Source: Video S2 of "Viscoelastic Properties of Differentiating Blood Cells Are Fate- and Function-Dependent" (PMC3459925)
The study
The authors differentiate human myeloid precursor cells (the HL-60/S4 line) in culture into neutrophil-, monocyte- and macrophage-like cells. They measure how suspended single cells deform in an optical stretcher, and test how the cells pass through narrow channels and migrate through porous membranes.

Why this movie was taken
It is part of the channel test, which imitates circulating cells being pushed through small blood vessels. Monocytes (apparently HL-60-derived) are driven by fluid pressure through constrictions in a transparent PDMS device. A companion movie shows macrophages in the same channels at the same pressure. The paper used 10 × 12 µm and 12 × 12 µm channels and 5–20 mbar; which channel and exact pressure apply here is not certain. The view is a single greyscale transmitted-light panel, with no fluorescent marker and no drug mentioned. Playback is in real time; no clock is printed and the frame rate is not given. Scale bar 10 µm.

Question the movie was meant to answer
How do monocytes behave when pushed through the narrow channels, and how long does each passage take?

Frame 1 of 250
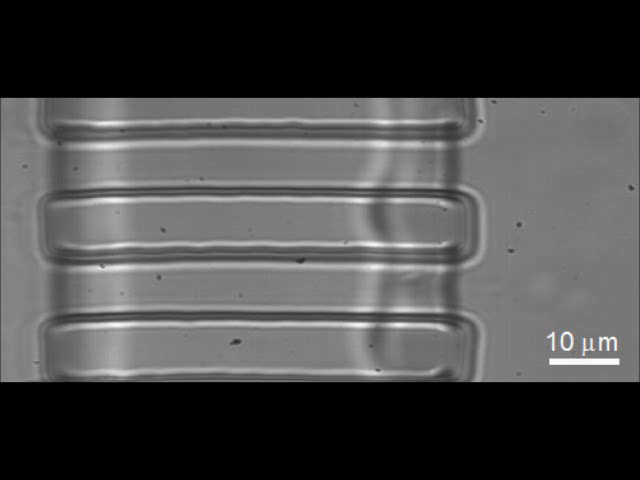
The system is a suspended monocyte meeting a microvessel-sized constriction. These monocyte-like cells, apparently derived from HL-60 precursors, are soft bodies: a membrane with spare area in folds, a thin actin cortex under tension, viscous cytoplasm and a large, stiffer nucleus. In the circulation, leukocytes wider than a capillary must elongate to pass, and known work shows that cortex and nucleus largely set how long entry takes. If entry is slow, the cell lodges and obstructs flow. Here fluid pressure supplies the force, so the cell need not crawl. The test is how readily it deforms at the mouth, how fast it then travels, and whether it recovers its shape on leaving. Active contraction could also matter if a cell is held long enough, but a quick passage would mainly report passive mechanics.

At this moment the constrictions appear unoccupied. Parallel lanes run between PDMS walls, probably the long blocks with rounded ends, and open into wider reservoirs at both ends; I see no clear cell outline blocking a mouth or filling a lane. The small dark specks are far too small to be monocytes. Without a cell in transit, this frame shows neither flow direction nor deformation, and serves as the baseline for timing the first entry.

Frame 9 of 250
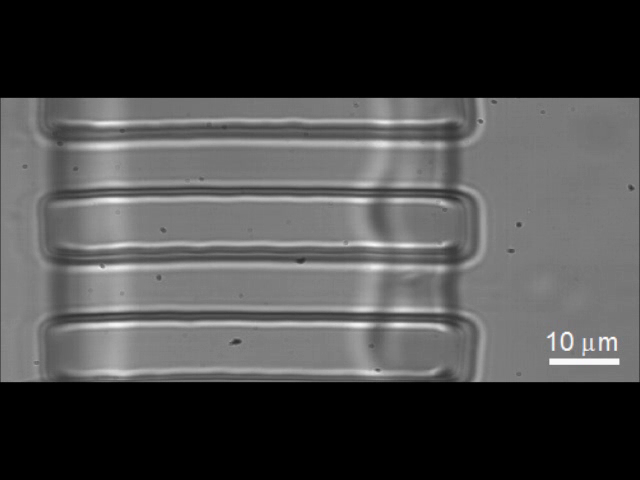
No monocyte has reached the constrictions yet: the lanes and both reservoirs stay free of any cell-sized body, so entry, deformation and transit timing have not begun. The small dark specks hold their positions throughout, so they are probably debris stuck to the glass or PDMS rather than particles carried by the fluid. Their stillness therefore does not tell us whether the medium is flowing. The faint pale patches in the reservoir also stay put, which argues against their being suspended cells drifting toward a mouth.

The empty lanes also show that no earlier cell is lodged in view. A trapped cell would raise the resistance of its own lane and divert flow into its neighbours, so the next monocyte should meet open channels. This wait probably reflects how sparsely cells are suspended upstream, and says nothing about their stiffness.

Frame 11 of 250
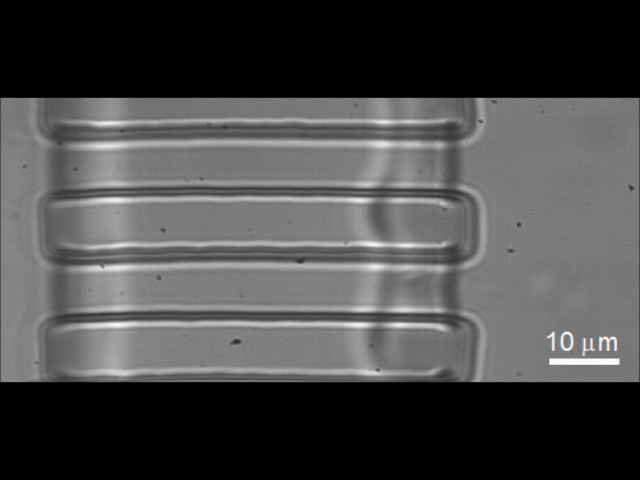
A monocyte has probably just crossed the lower visible lane, carried by the fluid faster than one exposure can freeze it. At frame 10 both walls of that lane lose their normal contrast along the same 44 µm, reaching from the mouth at the scale-bar end well into the lane, with lengthwise streaks between them. By frame 11 the walls are crisp again. A body filling the lane and smeared by its motion would change both walls together, whereas flicker would not single out one stretch of one lane. No outline or nucleus is resolved, so the identification stays provisional.

No cell was waiting at either mouth at frame 9, and none is lodged now. If this was a monocyte, its cortex and nucleus yielded without a delay that these frames can show, as expected for passive deformation or for a cell only slightly wider than the lane. A single smeared frame gives no direction, and says nothing about recovery of shape on leaving.

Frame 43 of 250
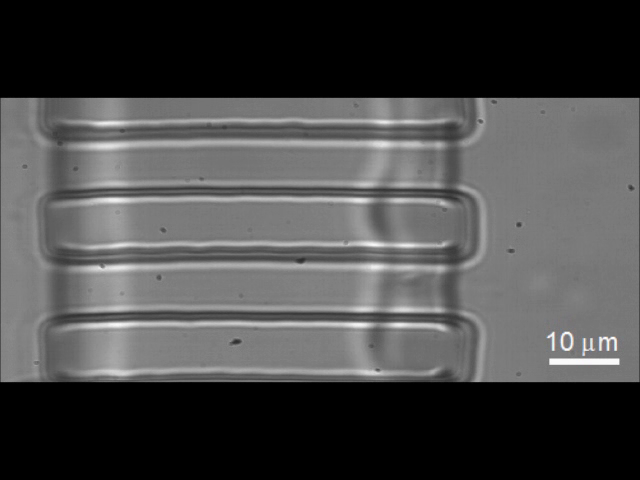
Monocytes are probably being driven from the scale-bar-side reservoir toward the opposite one. At 23 a smear in that reservoir converges on the mouth of the upper lane and both its walls soften just inside; at 24 only the outlet end of the same lane is affected, and then it is clear. The cell therefore enters and runs about 60 µm within roughly one frame step, leaving no visible time for its cortex and nucleus to resist. Another smear fills most of the upper lane at 36, and a fainter one meets the lower mouth at 17. None has a resolved outline.

A cell probably also uses the next lane, mostly below the view, at 25–27: the far wall of the lowest block changes along its length, then only near the outlet. From about 28 a faint curved edge stays in the outlet reservoir beside that block. It could be the rim of a monocyte that left this lane and was retained, though too little is visible to identify it.

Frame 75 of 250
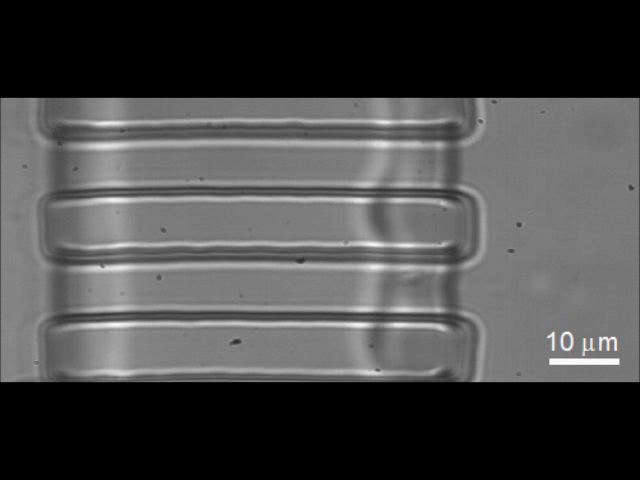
Monocytes arrive sparsely here, and the visible lanes stay open for most of the interval. The one probable arrival is at 73, when a faint smear runs through the scale-bar-side reservoir into the lower lane's mouth and the walls just inside change slightly. At 74 it is gone, so the cell did not lodge, and its cortex and nucleus caused no measurable delay. The faintness suggests a cell moving too fast to leave much trace in one exposure; one still faster could be missed altogether.

The faint rim at the lower border persists beside the outlet end of the lowest block and creeps slightly farther into view, by 0.1–0.2 µm. A body that moves this slowly is not being swept along with the fluid. It could be a cell stuck near the exit of the next lane and spreading or shifting gradually. The walls and specks do not move with it, which counts against a fixed device edge, but its identity remains open.

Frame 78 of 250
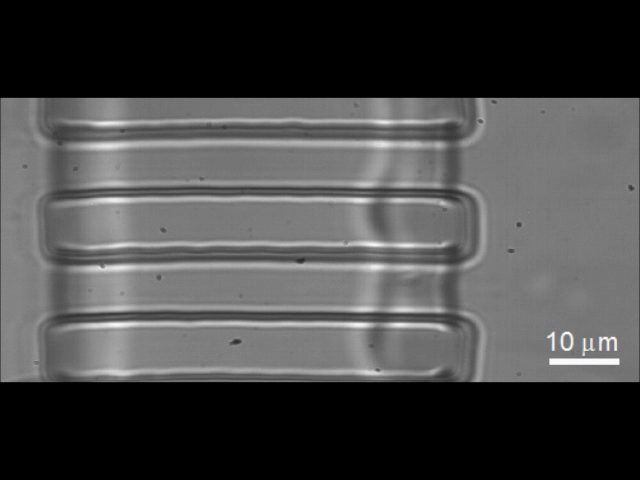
A monocyte is probably sweeping through the inlet reservoir at 78: a slanting smear passes close to the inlet end of the lowest block, near the lower border. Its path suggests that it is bound for the next lane, mostly out of view, or is being carried around the block end. It has no outline, so neither its shape nor the response of its cortex and nucleus can be read. The two visible lanes are clear at 76–78, with no cell waiting at a mouth.

The faint rim at the outlet side keeps its place and curve apart from its slow creep, and makes no step at 78. That fits a body held at or near the exit of the next lane better than one being carried. Whether it is a monocyte, and whether it slows the cells leaving there, cannot be told from this short interval.

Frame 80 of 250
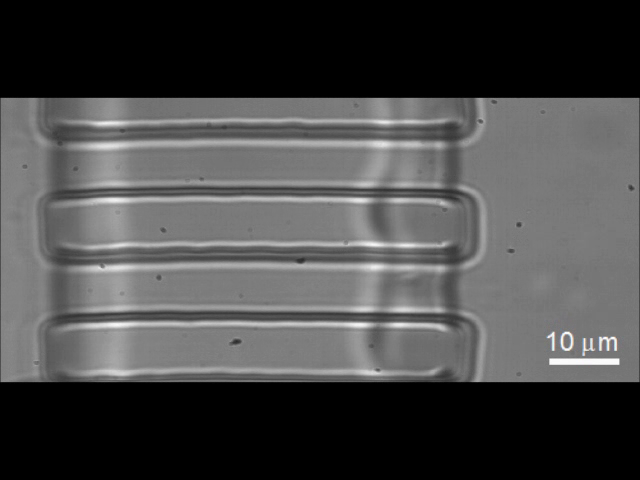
A monocyte probably crosses the lower lane from the inlet reservoir to the outlet within one frame step. At 79 a broad smear in the scale-bar-side reservoir narrows into the lower mouth, and both walls change over the first 24 µm of the lane. At 80 the change is confined to the outlet end, and the rest of the lane is clear. This repeats the direction and speed of the upper-lane passage at 23–24.

The reservoir smear is wider than the opening, so the cell, or at least its trace, becomes narrower as it enters. Its cortex and nucleus yield with no pause that can be seen, which favours passive deformation by the pressure over active contraction. The outline is never resolved, and nothing shows whether the cell rounds up after leaving. The rim beside the outlet of the next lane does not respond to this passage.

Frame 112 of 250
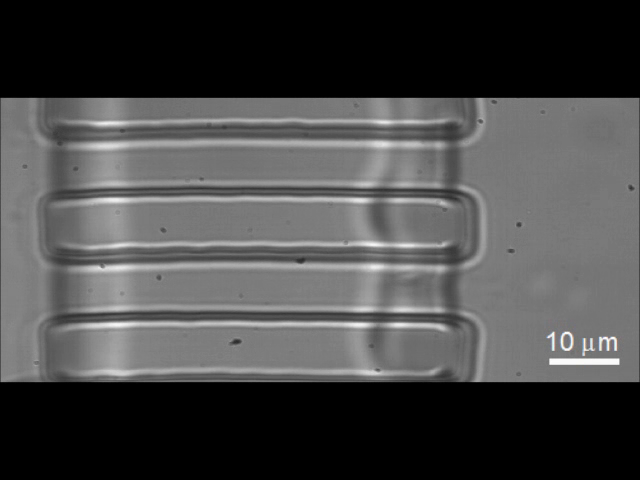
Monocytes probably continue to pass singly and fast. At 92 a smear runs from the inlet reservoir along the whole upper lane, and at 93 another fills the lower lane; each is confined to a single frame. A third approaches the upper mouth at 111 and marks only the outlet part of that lane at 112. The next lane, below the view, is probably used too at 88. These faint, lane-long traces mean that each cell travels up to about 60 µm in one exposure, with no stall at the mouth while its cortex and nucleus yield. That fits passive passage of soft cells, or of cells barely wider than the lanes; without outlines the two cannot be separated.

The rim at the outlet of the next lane has crept about 0.2 µm farther into view since 80. Its persistence suggests a retained body, but the cells leaving the two visible lanes are not delayed beside it.

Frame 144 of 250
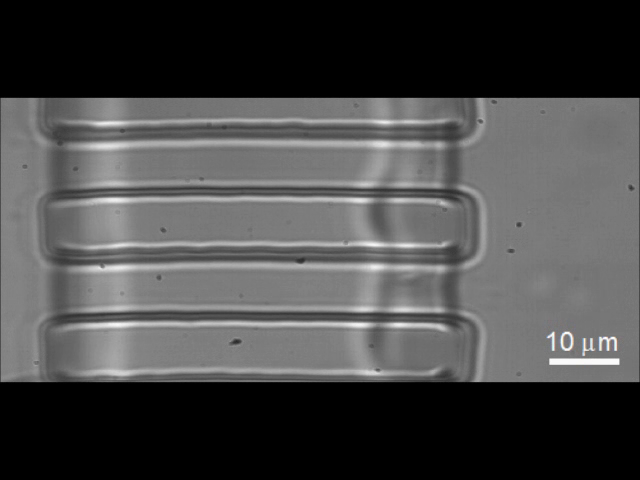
Monocytes probably pass more often, still without plugging the visible lanes. Smears fill much of the upper lane at 125 and 133 and the lower lane at 114, and another meets the upper mouth at 113, each for one frame. One passage is followed from end to end: a smear approaches the lower mouth at 138, the cell occupies the inlet half of the lane at 139 and the outlet end at 140. Once its cortex and nucleus have yielded, it runs with the fluid.

The next lane, at the lower border, behaves differently. A cell reaches its outlet end by 122–123 but remains there until 125; others leave faster, at 133–134 and 141–142. As they leave, at 125 and 142, the outlet-side rim briefly draws back by about 0.5 µm and then returns. The rim probably belongs to a soft or loosely held body beside that exit, perhaps a retained monocyte, which slows some cells and is pushed aside. Optical overlap with the passing cells could mimic the recoil.

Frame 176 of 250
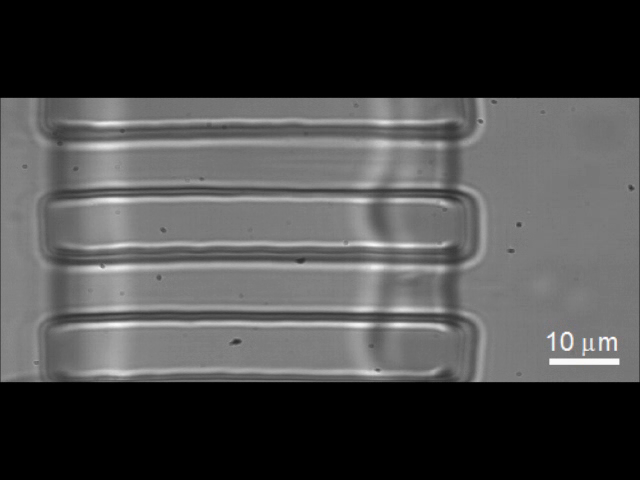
A monocyte is squeezed into the upper lane and then runs along it. At 174 smears cross the inlet reservoir; at 175 a streaked body about 12 µm across bulges outside the upper mouth, with its front already some 20 µm inside; at 176 the bulge has gone and the lane's middle carries lengthwise streaks between softened walls. The body is wider than the lane, so its cortex, cytoplasm and nucleus must have narrowed within about one frame step, probably by passive flow. Fainter smears meet the lower mouth at 153 and fill the lower lane at 164, without a stall.

In the next lane a cell crosses quickly at 168, then stays at the outlet end from about 169 to 174. The rim there draws back as it leaves and recovers afterward. This supports a yielding obstruction at that exit. A strongly refractive, blurred body also fills the same outlet corner at 157–159, just after another cell has crossed that lane; it may be the emerging cell, but its outline is not resolved.

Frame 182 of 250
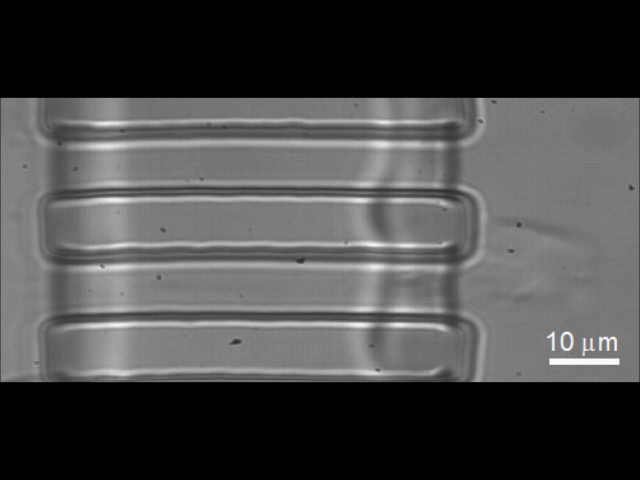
Monocytes follow one another closely into the lower lane. At 181 a slanting smear enters its mouth from the inlet reservoir. At 182 softened walls and streaks show a cell already spread along the lane, while a second body lies against the block end just outside the same mouth. This one is smeared, roughly 12–14 µm wide and longer along its path, so it is cell-sized and wider than the opening. Since the flow runs inward, it is arriving, and its cortex and nucleus have yet to yield. The cell ahead does not block it visibly, so the lane still conducts fluid with one monocyte inside.

The cell that entered the upper lane at 175 reaches the outlet end by 177 and is gone at 178, about three frames in mouth and lane together. A smear at 179 also crosses the inlet reservoir, with no visible-lane passage resolved after it; a cell crosses the next lane at 179–180. Shape recovery is not resolved in any of them.

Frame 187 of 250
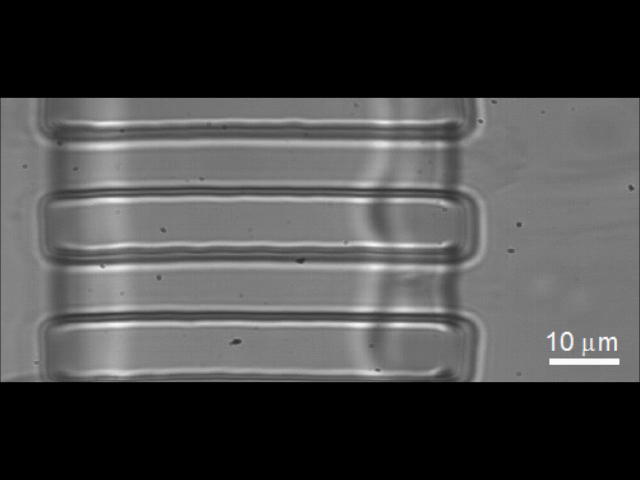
Monocytes keep entering both visible lanes from the scale-bar-side reservoir without lodging. The body outside the lower mouth at 182 is drawn in by 183, when a smear about 40 µm long occupies the outlet half of that lane and reaches the exit; by 184 the lane is clear. Though wider than the opening, it is delayed by no more than about one frame while its cortex and nucleus narrow. Fainter, faster passages follow, in the upper lane at 185 and the lower lane at 186, each with a reservoir smear leading into the mouth.

At 187 a granular body about 10 µm across lies in the upper mouth, with a smear trailing behind it into the reservoir. Being more compact than the preceding smears, it is probably slowed as it meets the constriction, while the trail records how fast it arrived or shows another cell behind it. Entry therefore seems to cost some cells more time than others, perhaps through size or nuclear position.

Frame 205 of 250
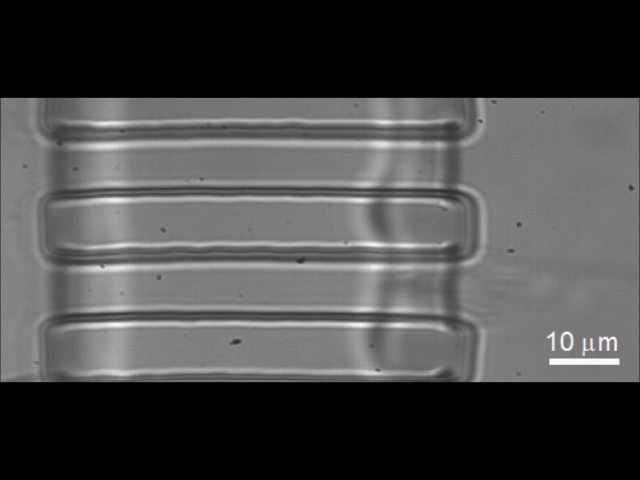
The monocyte met at the upper mouth at 187 runs the length of its lane: at 188 its smear occupies the inlet half, at 189 the outlet half, and by 190 the lane is clear. It advances about 30 µm per frame once its cortex and nucleus have yielded. A faster cell leaves a lane-long trace in the upper lane at 198.

At 205 another monocyte is entering the lower lane. Parallel streaks fill its mouth, the walls are softened for about the first 17 µm, and a broader band trails back into the inlet reservoir. The mouth was clear at 204, so the cell has been drawn in without a visible wait.

At the outlet of the next lane a cell again lingers, from about 195 to 197, and the rim beside it draws back slightly as it leaves at 198. That repeats the delays at 123–125 and 169–174, and suggests that the retained body still narrows this one exit while the visible lanes stay free.

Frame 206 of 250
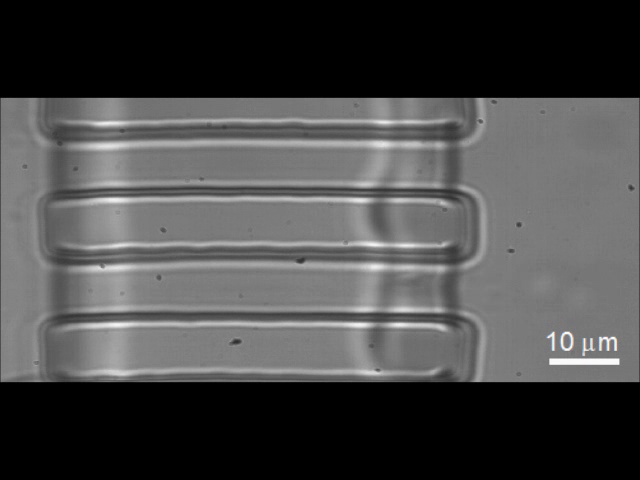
The monocyte that was entering at 205 is now inside the lower lane, still carried inward by the fluid. The streaks outside the mouth have gone, and both walls are softened along nearly 50 µm, from a little beyond the mouth almost to the outlet. So it has cleared the mouth and covered most of the lane within one frame step, with no detectable hold-up. A stiff cell waiting for its cortex and nucleus to yield should still be at the opening.

Such a brief stay fits a soft cell deforming passively, or one hardly wider than the channel, and leaves little time for actin remodelling or active contraction. Another cell probably passes through the next lane, whose visible wall changes along its length in this frame.

Two faint rounded patches in the inlet reservoir are the stationary ones noted at frame 9, so they are not monocytes rounding up after exit. Shape recovery remains unmeasured.

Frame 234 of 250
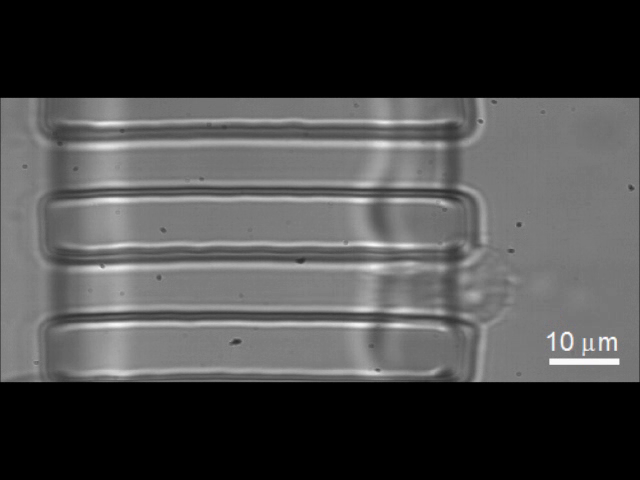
A monocyte is caught entering the lower lane, with the first clearly resolved outline. At 233 a granular body about 13 µm across lies against the mouth, with a smear trailing back into the inlet reservoir along its path of arrival. By 234 its rear bulge is still 12–13 µm across, a bright spot inside it has moved about 1.5 µm inward, and its front is drawn out some 17 µm into the lane. The lane is only about 7–9 µm between its walls, so the cell narrows greatly: its cortex and cytoplasm conform to the opening. The bright spot could be part of the nucleus or a granule. The cell is sharper than the others because it moves more slowly here.

Other monocytes passed faster. One entered the lower lane at 228, lay within it at 229 and reached the outlet end at 230; fainter, single-frame traces crossed the lower lane at 210 and the upper at 218 and 232. The same lanes thus let through both rapid and briefly delayed cells, which points to differences between cells.

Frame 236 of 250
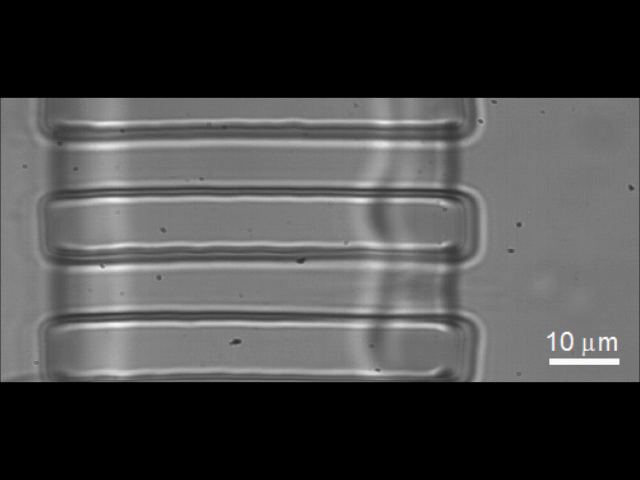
The monocyte is squeezed fully into the lane from the reservoir. By 235 the rear that bulged to 12–13 µm has shrunk to roughly the width of the mouth, the bright spot has moved about another 1.5 µm inward, and the drawn-out front reaches slightly farther inside. At 236 the mouth is clear, and the cell is a smear in the inlet half of the lane, with faint streaks between softened walls.

For this cell entry is the slow step: it stays at the mouth for three frames, 233–235, advancing only one or two micrometres per frame at its rear, and then accelerates sharply. Probably the cortex, cytoplasm and nucleus yield under pressure until the widest part fits; resistance then falls and fluid sweeps the cell down the lane. This differs from the fast cells that crossed with no visible pause. The brevity favours passive flow over active contraction, but nothing here separates the contribution of the nucleus from that of the cortex.

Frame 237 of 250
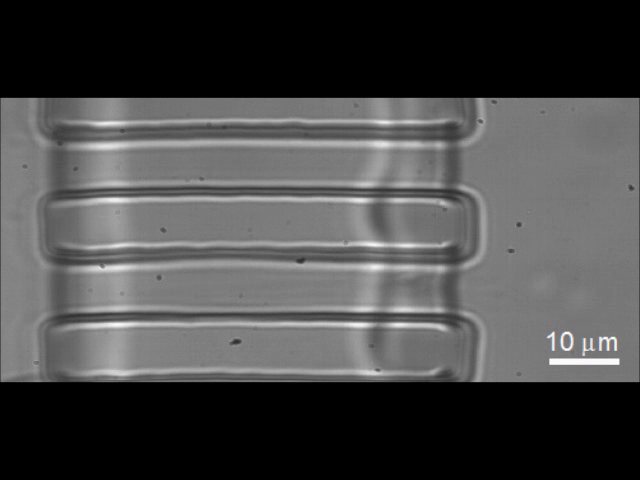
The monocyte is now running down the lower lane, carried by the fluid as a body already narrowed to fit. At 236 the walls of the inlet half had lost contrast, with streaks between them. By 237 those edges are crisp again, and the softened stretch lies about 21 µm farther along, in the outlet half. The cell therefore moves some ten times faster inside the lane than its rear moved while yielding at the mouth. No outline or nucleus is resolved.

Once inside, the cell shows no stall. Its widest part, probably including the nucleus, has already yielded, so wall drag and fluid pressure should govern its speed. It is still slower than the cells whose traces filled a whole lane in one exposure, perhaps because it fits more tightly against the walls. Such speed leaves little time for active contraction. Its exit and shape recovery have not been seen yet.

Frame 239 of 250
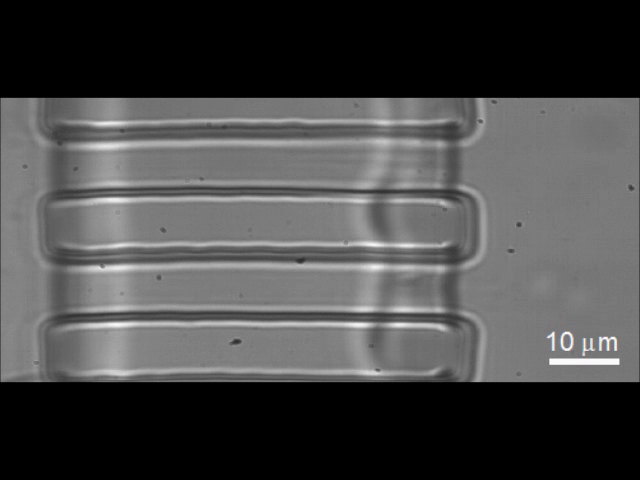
Another monocyte is forced into the upper lane from the scale-bar-side reservoir, as the delayed cell leaves the lower one. At 238 a streaked body about 12 µm across, wider than the opening, bulges outside the upper mouth while its front already lies over 10 µm inside. By 239 the bulge is gone and the cell occupies the inlet half of the lane, where the walls are softened. Its cortex, cytoplasm and nucleus must therefore narrow to fit within about one frame step, with no time for substantial active remodelling. The cell at 233–235 needed three frames, so entry time varies between cells of similar visible width, perhaps with stiffness or nuclear position.

That earlier cell is at the outlet end of the lower lane at 238 and gone by 239. Mouth and lane together took it six frames, half of them spent entering. The smear reaches the outlet reservoir, but without an outline from which to judge whether the cell rounds up.

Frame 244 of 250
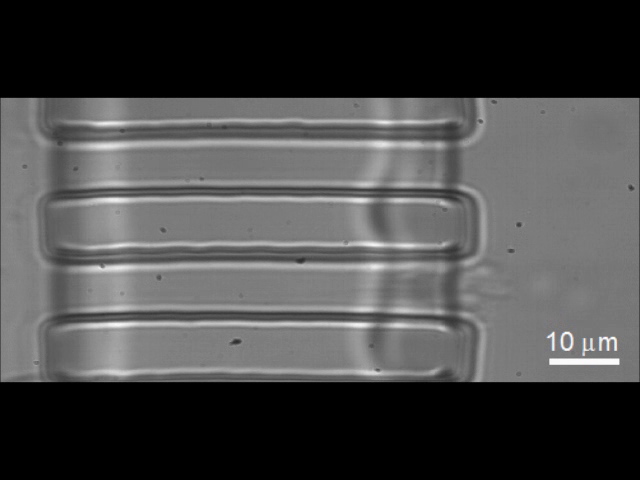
The monocyte in the upper lane runs its length without stalling. Its smear lies in the inlet half at 239, about 20 µm farther along at 240, and at the outlet end at 241; by 242 the lane is clear. Counting from its appearance at the mouth at 238, it spends four frames in mouth and lane together, one of them at the mouth. Once its widest part has yielded, the cell is probably carried with the fluid, slowed somewhat by its fit against the walls. Its exit and rounding up are not resolved.

A smear passes the scale-bar corner of the inlet reservoir at 243, and at 244 another monocyte appears at the lower mouth. Streaked texture bulges about 5 µm into the reservoir, and the walls are softened for some 20 µm inside, so the cell is drawn out across the opening with its trailing part still outside. The mouth was clear at 243. Whether its cortex and nucleus delay it remains open.

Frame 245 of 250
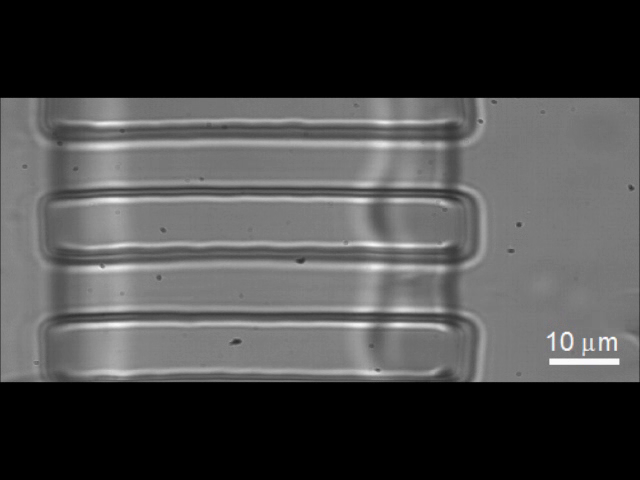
The monocyte at the lower lane's mouth has been pushed inside within one frame step and is already midway along the lane. Its bulge outside the opening is gone, and both lane walls are softened over about 40 µm, from beyond the inlet end toward the outlet. The slight texture left near the mouth was there before the cell arrived and is a fixed feature. Entry took less time than for the cell delayed at 233–235, which fits a soft cortex and nucleus yielding passively, to a degree that varies between cells. There is no sign of active contraction, and little time for it.

The curved edge of another body appears at the far border of the inlet reservoir, near the scale bar, probably the next cell arriving on the flow. The outlet-side rim lies beside the exit of the next lane, so it cannot be a cell waiting to enter there; a body retained at that exit still fits best.

